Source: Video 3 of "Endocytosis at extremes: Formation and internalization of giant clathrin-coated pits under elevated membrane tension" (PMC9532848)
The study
The authors use live super-resolution fluorescence imaging of cultured human SUM159 cells and Drosophila embryos to follow how clathrin-coated structures form and leave the plasma membrane, and how mechanical load affects this.

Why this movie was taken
It looks at clathrin coats in a living tissue during dorsal closure, when forces act on the epidermis. It shows the lateral epidermis of a late (about stage 14) Drosophila embryo expressing clathrin-mEmerald (UAS/GAL4), untreated, imaged by TIRF-SIM at 22°C through the vitelline membrane. The single channel is shown in orange: brighter means more clathrin. Ordinary coated pits are about 100–200 nm wide and can appear as small rings. Top: full field with four numbered boxes. Bottom: zooms 1–4 of these boxes. The printed clock runs from 0 to 894 s, apparently about 6 s per frame. A printed label marks a hemocyte, a migratory blood cell. No scale bar is stated.

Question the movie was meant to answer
What sizes, shapes and behaviour over time do clathrin structures have in this tissue, particularly in the four boxed regions?

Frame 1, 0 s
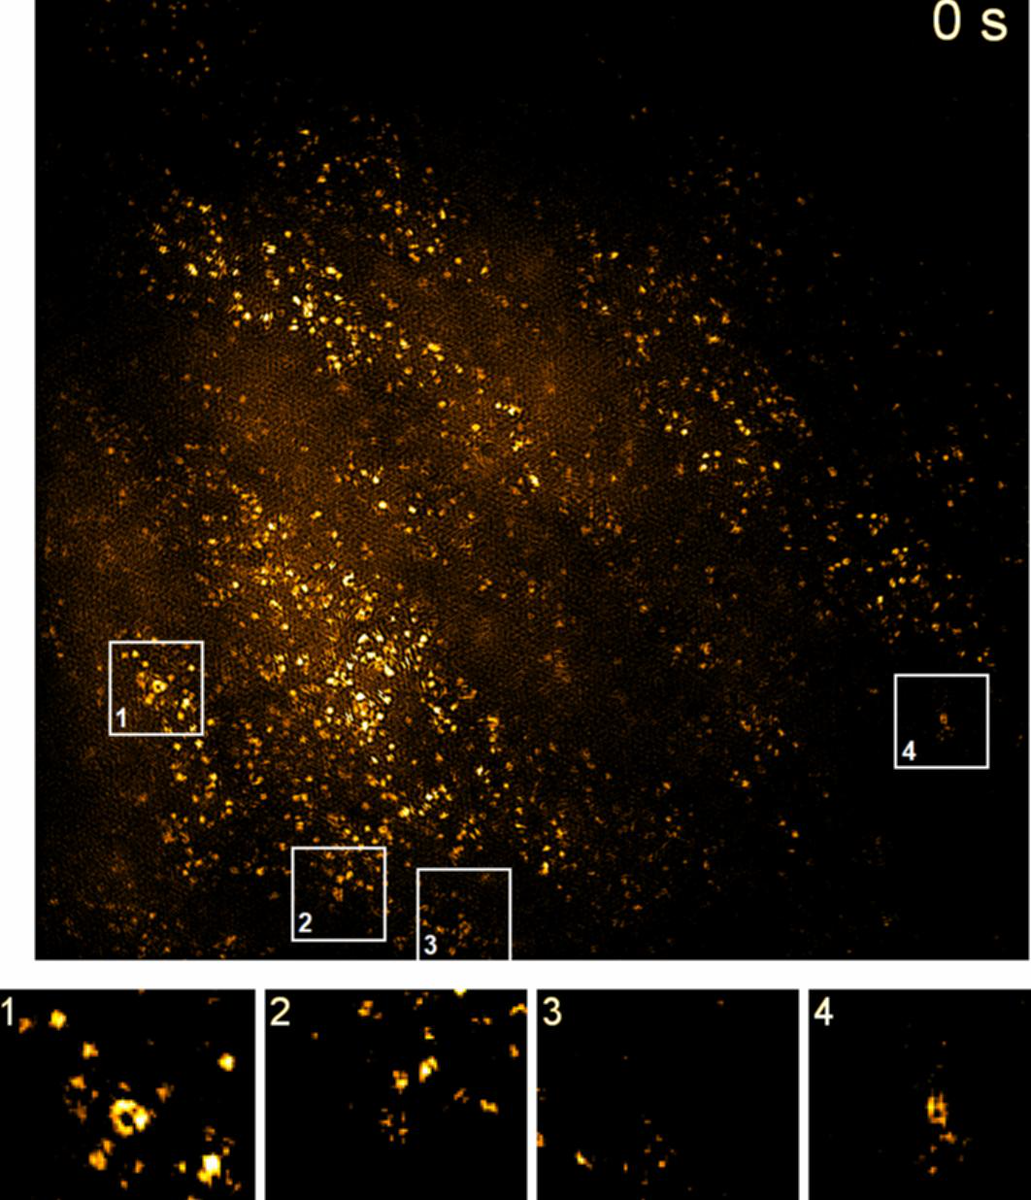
The epidermal cells of this embryo are taking up membrane and receptors through clathrin coats. Clathrin triskelia, recruited by adaptors such as AP2, assemble into a lattice on the inner face of the plasma membrane. As the lattice curves, the membrane becomes a pit, which dynamin cuts free, and the coat is then shed; in many cells this takes about a minute or less. Bending costs more energy when the membrane is taut, and in cultured cells high tension slows coats or stalls them. Dorsal closure offers a natural test, because the lateral epidermis is stretched as it is drawn toward the dorsal midline.

At the start, many coats coexist at different stages: clathrin-mEmerald marks hundreds of discrete spots, dense in some areas and sparse in others. Part of that patchiness may reflect which curved surfaces lie within the evanescent field, and the diffuse haze is probably cytosolic or deeper clathrin. Most spots look like ordinary pits, but region 1 contains a ring with a clear centre, noticeably wider than its neighbours. It could be a large coat seen face-on, several pits around a clathrin-poor patch, or a clathrin-bearing endosome. Region 4 holds an isolated, elongated assembly, while regions 2 and 3 hold only scattered small spots. One frame cannot say which will grow, persist or disappear.

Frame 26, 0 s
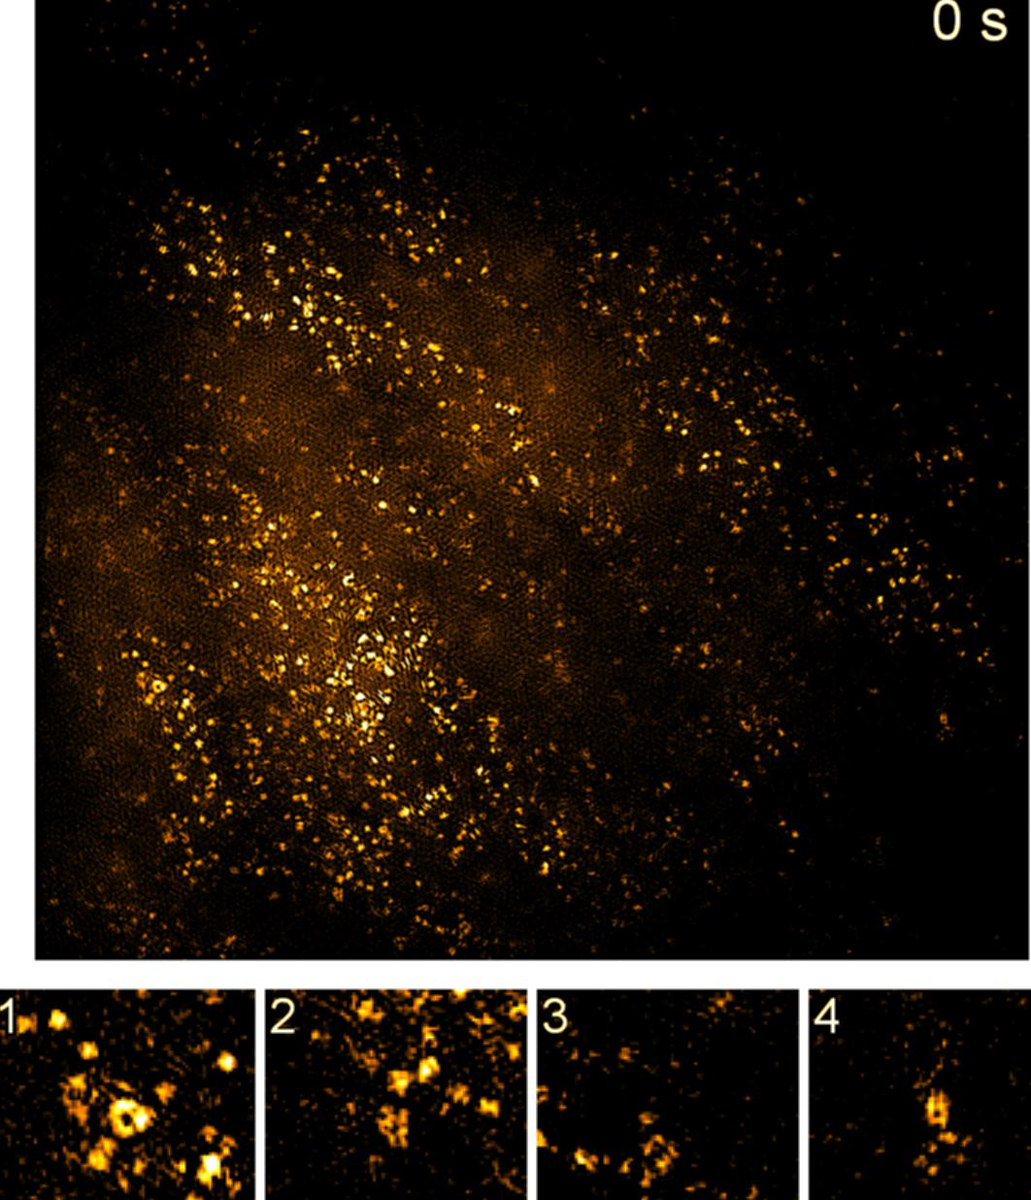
The clathrin population has not changed, because the clock still reads 0 s and the same coats occupy the same places across the epidermis. The extra signal in the zooms comes from a more sensitive display, not from new clathrin assembly.

That display does correct my earlier reading of regions 2 and 3. Besides small pits, each holds a dim, loosely connected clathrin assembly with a hint of a clear centre, wider than a typical spot. These could be sparse lattices, several neighbouring pits with too little clathrin between them to detect, or coated structures lying slightly deeper in the evanescent field. SIM reconstruction can also turn weak signal into ring-like texture, so their shape is provisional. The bright ring in region 1 is sturdier, as its clear centre survives both displays, and region 4 keeps its elongated assembly. Only persistence or coordinated change over time can separate large coats from clusters of ordinary pits.

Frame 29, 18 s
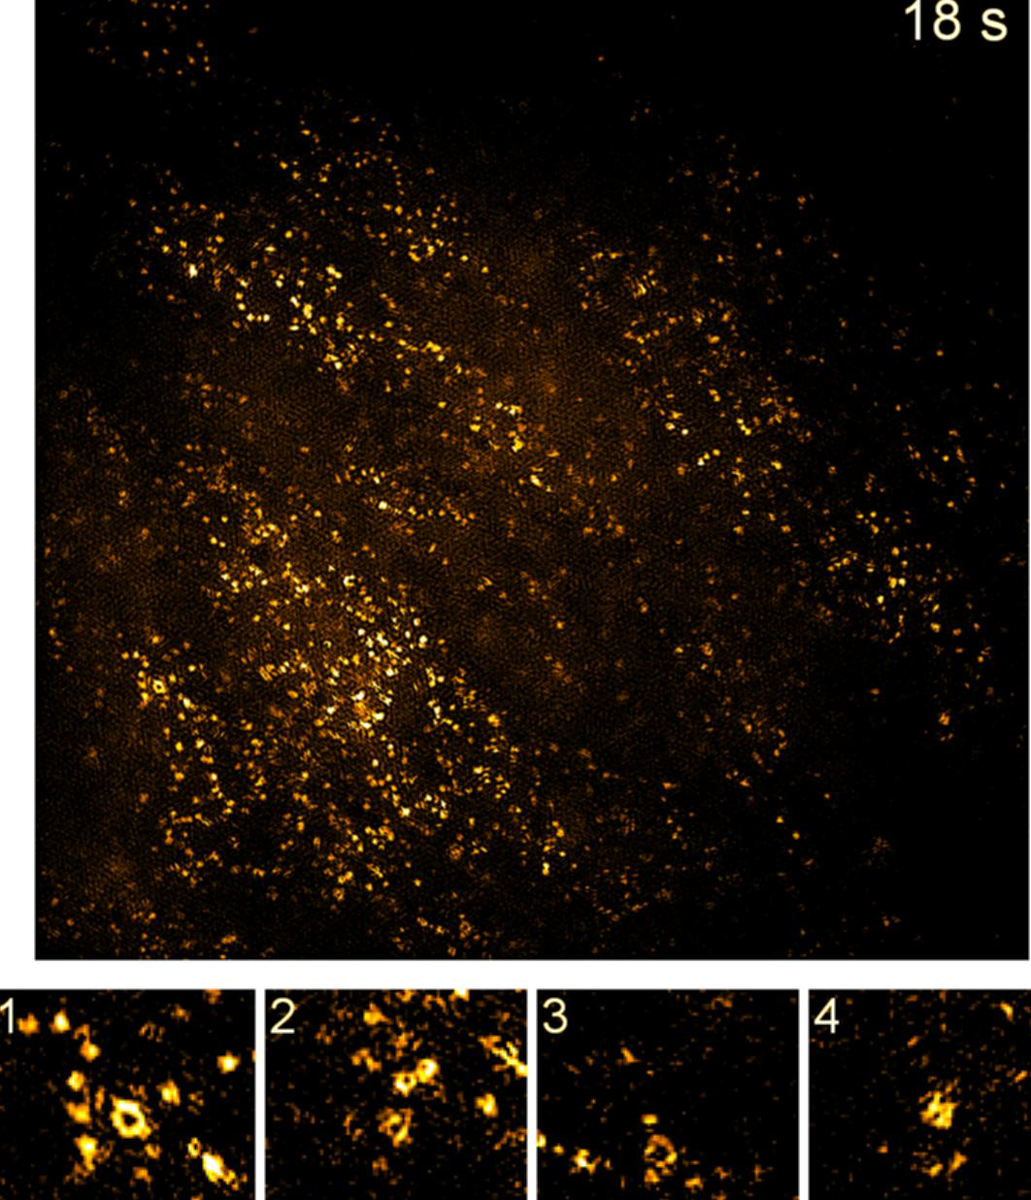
The large clathrin assemblies are holding together over these 18 s. In region 1 the ring keeps both its place and its clear centre, and its rim now looks more evenly closed. The dim assemblies in regions 2 and 3 also recur at the same sites, and region 3 now resolves as a ring. That makes random reconstruction texture a weaker explanation for them, although their outlines still fluctuate from frame to frame.

In other cells, a domed coat viewed from above looks like a ring because its sloping sides put more clathrin along the line of sight than its top. These rings could be unusually wide domes, but clustered pits and endosomes remain possible, since 18 s is shorter than many ordinary pits live. Region 4's assembly looks more compact than at the start, so its elongation was not a fixed feature. The diffuse haze has faded somewhat, probably through bleaching or a slight focus change rather than clathrin recruitment.

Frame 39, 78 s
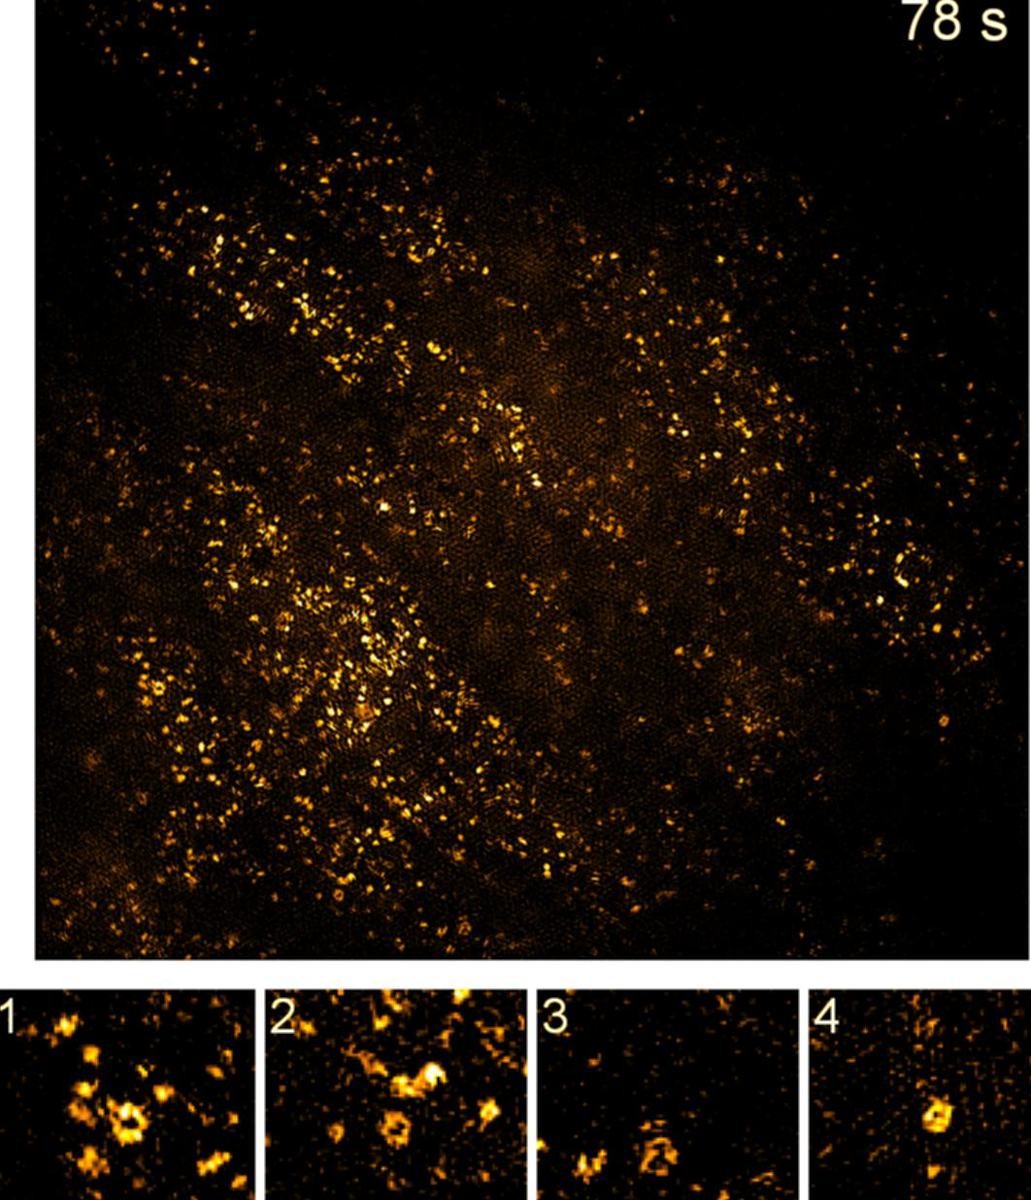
The large clathrin assemblies are outlasting some of their small neighbours. In region 1, a compact coat near the ring that was bright at 18 s has faded almost completely by 78 s, as expected if a pit pinched off and uncoated, though a small axial shift could also dim it. The ring itself keeps its site and clear centre, somewhat dimmer and more uneven. The rings in regions 2 and 3 also remain, and region 4's irregular assembly has resolved into a compact ring, which could reflect clathrin rearranging into a domed coat.

Staying in place for over a minute, with little change in width, makes a chance grouping of short-lived pits less likely. Clathrin can still exchange within such a coat, so persistence does not mean a frozen lattice. A stalled or slowly maturing coat fits, probably under membrane tension, but tension is not measured here. A tethered endosome or a stable cluster of pits remains possible.

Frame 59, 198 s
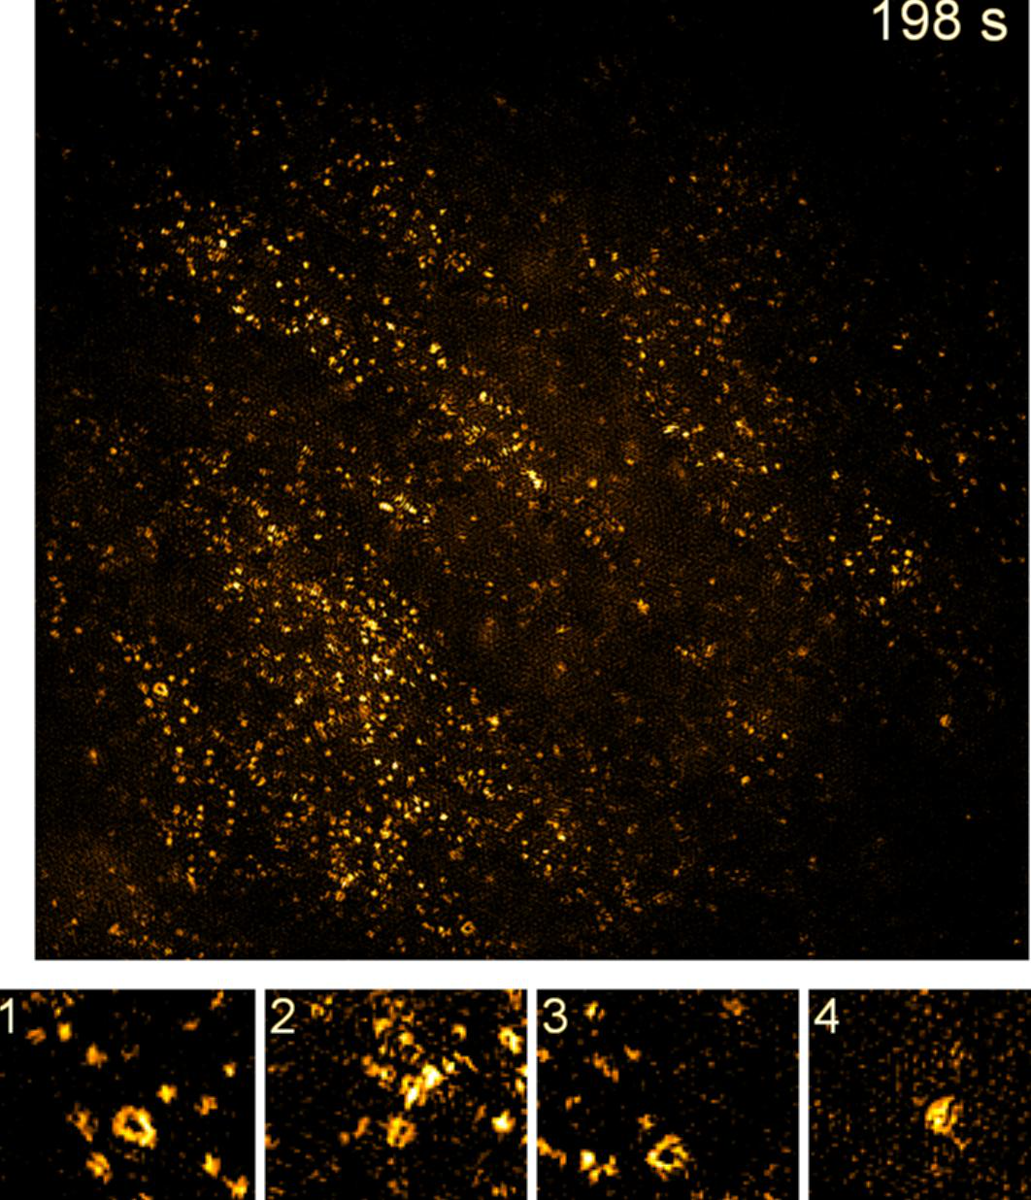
The epidermal cells are keeping their large clathrin assemblies for more than three minutes, while many smaller coats around them come and go. In region 1 the ring has persisted with an open centre as several close neighbours faded, so it does not depend on those pits for its shape. Region 3's ring has gradually become brighter and more continuous. Clathrin was probably added or redistributed along its rim, although a small focus shift could also sharpen it. The ring in region 2 remains, but its centre is less clear.

Region 4's assembly is somewhat weaker and its outline flickers: the crescent at 198 s is not held from frame to frame, so it need not mean disassembly. The ordinary coats in the adjoining epidermis lost about half their brightness together between roughly 90 and 130 s, while coats elsewhere did not. This patch of tissue is therefore probably moving slightly out of the evanescent field. None of the four large coats has clearly been released. Long-lived coats that rarely complete budding now fit better than ordinary pits, but clathrin alone cannot exclude tethered endosomes or renewed pit formation at fixed sites.

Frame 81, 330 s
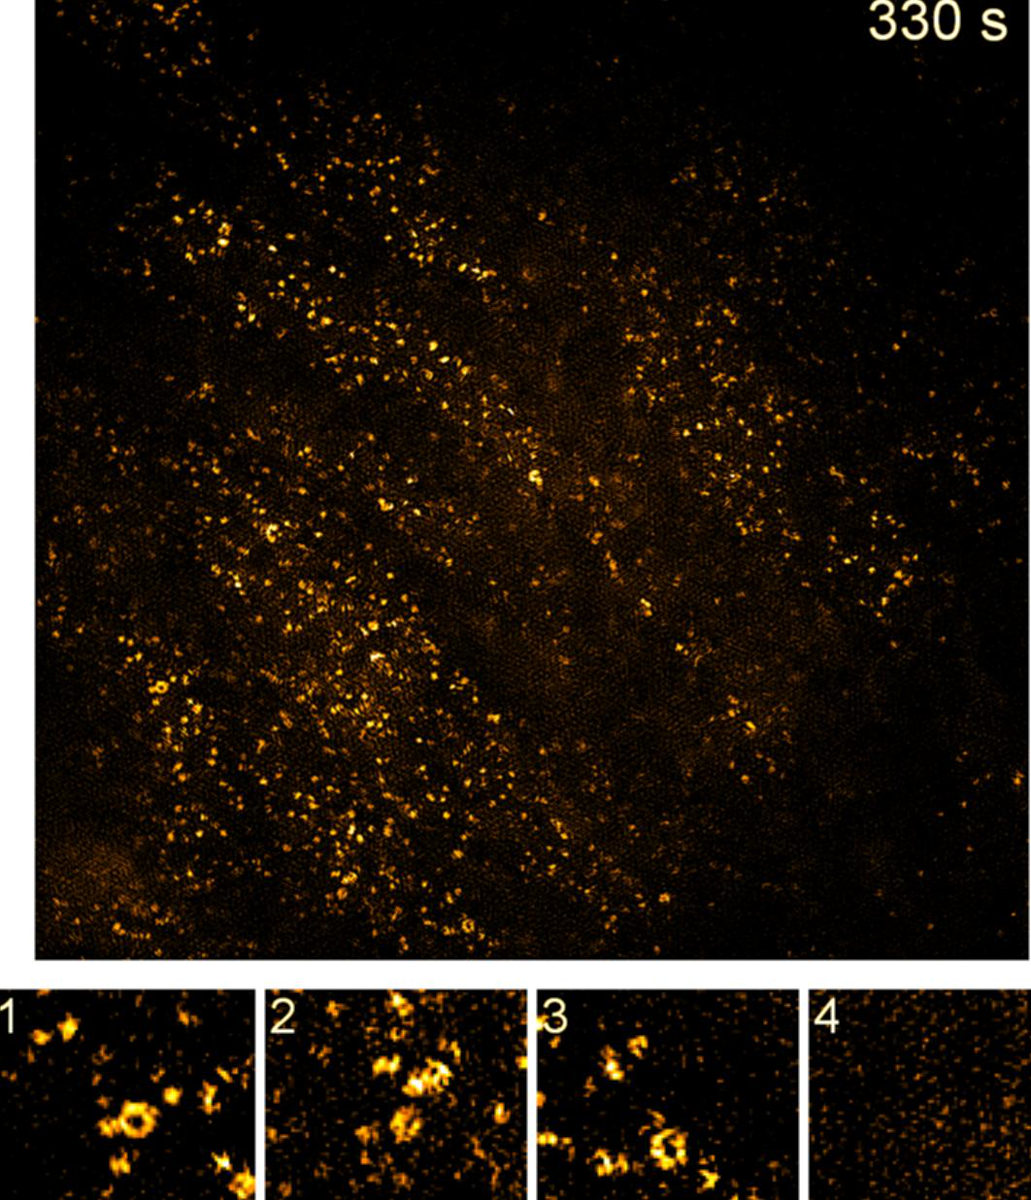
Region 4's large clathrin coat has dropped out of view, most likely because its patch of epidermis is being pushed away from the imaging surface rather than because the coat was internalised. The coat was compact until about 234 s, dimmed by 252 s and was gone by 288 s. The ordinary coats in the adjoining epidermis have also dimmed together, to about a third of their earlier brightness. Over the same interval new clathrin spots appear beside region 4 from about 240 s and inside it from about 270 s. They behave differently from epidermal pits: few are at the same site even 6 s later, whereas most epidermal coats are. They are probably carried in the edge of a motile cell, such as the hemocyte named for this movie, sliding over the epidermis. Internalisation of the coat at the same moment cannot be excluded, but nothing here reports it, and its four minutes in view are a minimum lifetime.

The rings in regions 1 and 3 keep their sites and widths past five minutes while small coats around them change; region 1's rim opens at about 234–264 s and closes again by 294 s. Region 2's assembly persists without a reliable ring shape. General bleaching cannot explain region 4's loss, since these three remain bright.

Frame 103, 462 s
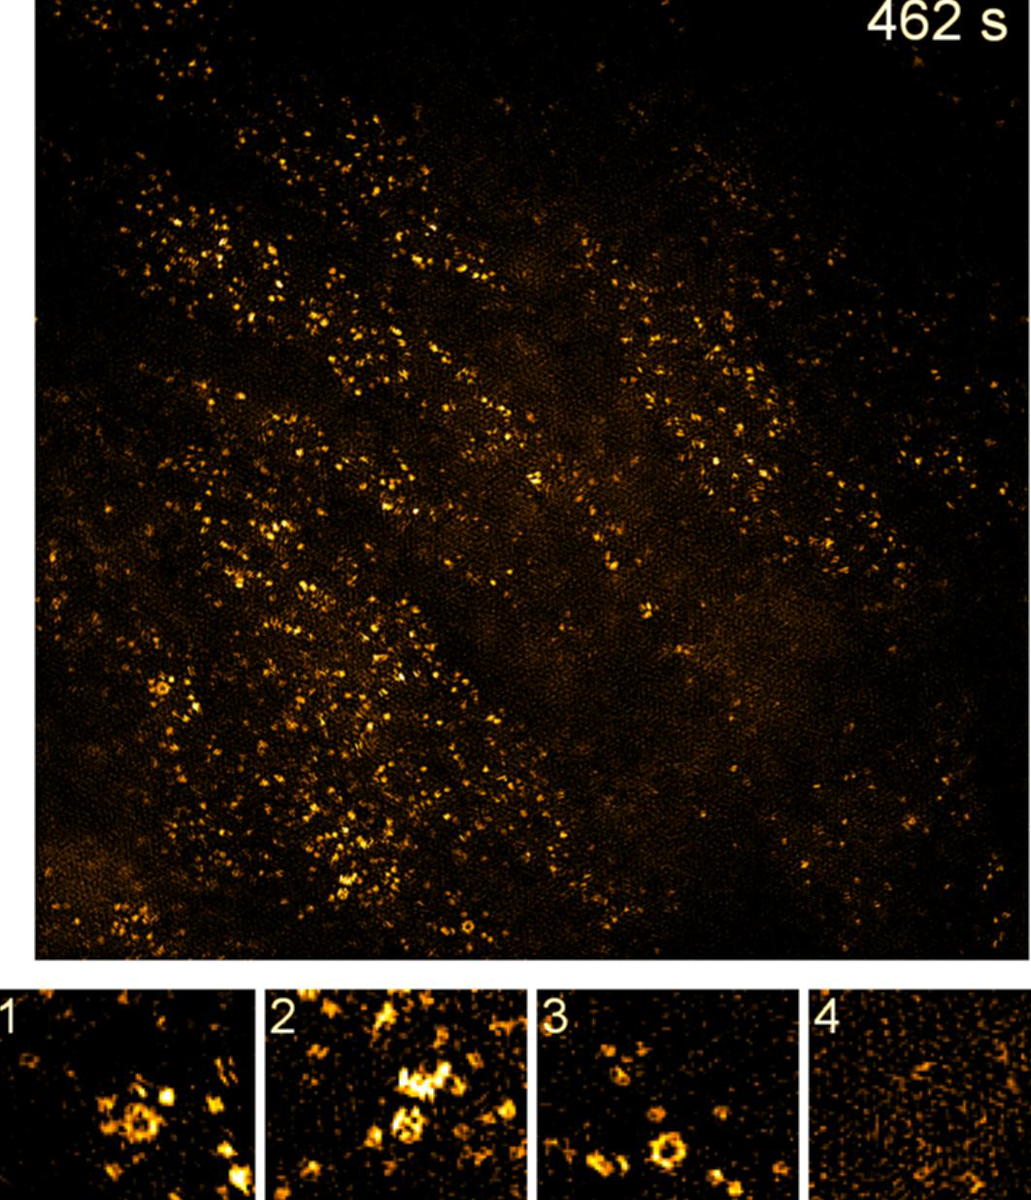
The epidermal cells are keeping three of the large clathrin assemblies in place beyond seven and a half minutes. In region 3 the ring holds its width and open centre while nearby small coats fade, so its shape does not depend on them. Region 1's ring dims and becomes uneven but stays recognisable, a fluctuation it has shown before. In region 2 an open centre is visible again by 462 s, so the earlier loss of ring shape was not disassembly. The adjoining assembly brightens from about 438 s, either by adding clathrin or as close neighbouring pits crowd together.

Region 4 has not regained its large coat. The small spots there shift or vanish between frames and show almost no positional memory over 24 s, so they probably belong to the motile cell now covering this patch. A faint sheet of diffuse clathrin and further mobile spots spread from region 4's side of the field toward its middle, as a flattened cell would. The epidermal coats bordering region 4 keep fading as a group, to about a fifth of their initial brightness, which fits tissue pushed deeper by that cell. Such group changes are poor evidence for altered endocytosis; the persistence of individual rings is stronger evidence for slow or stalled coats.

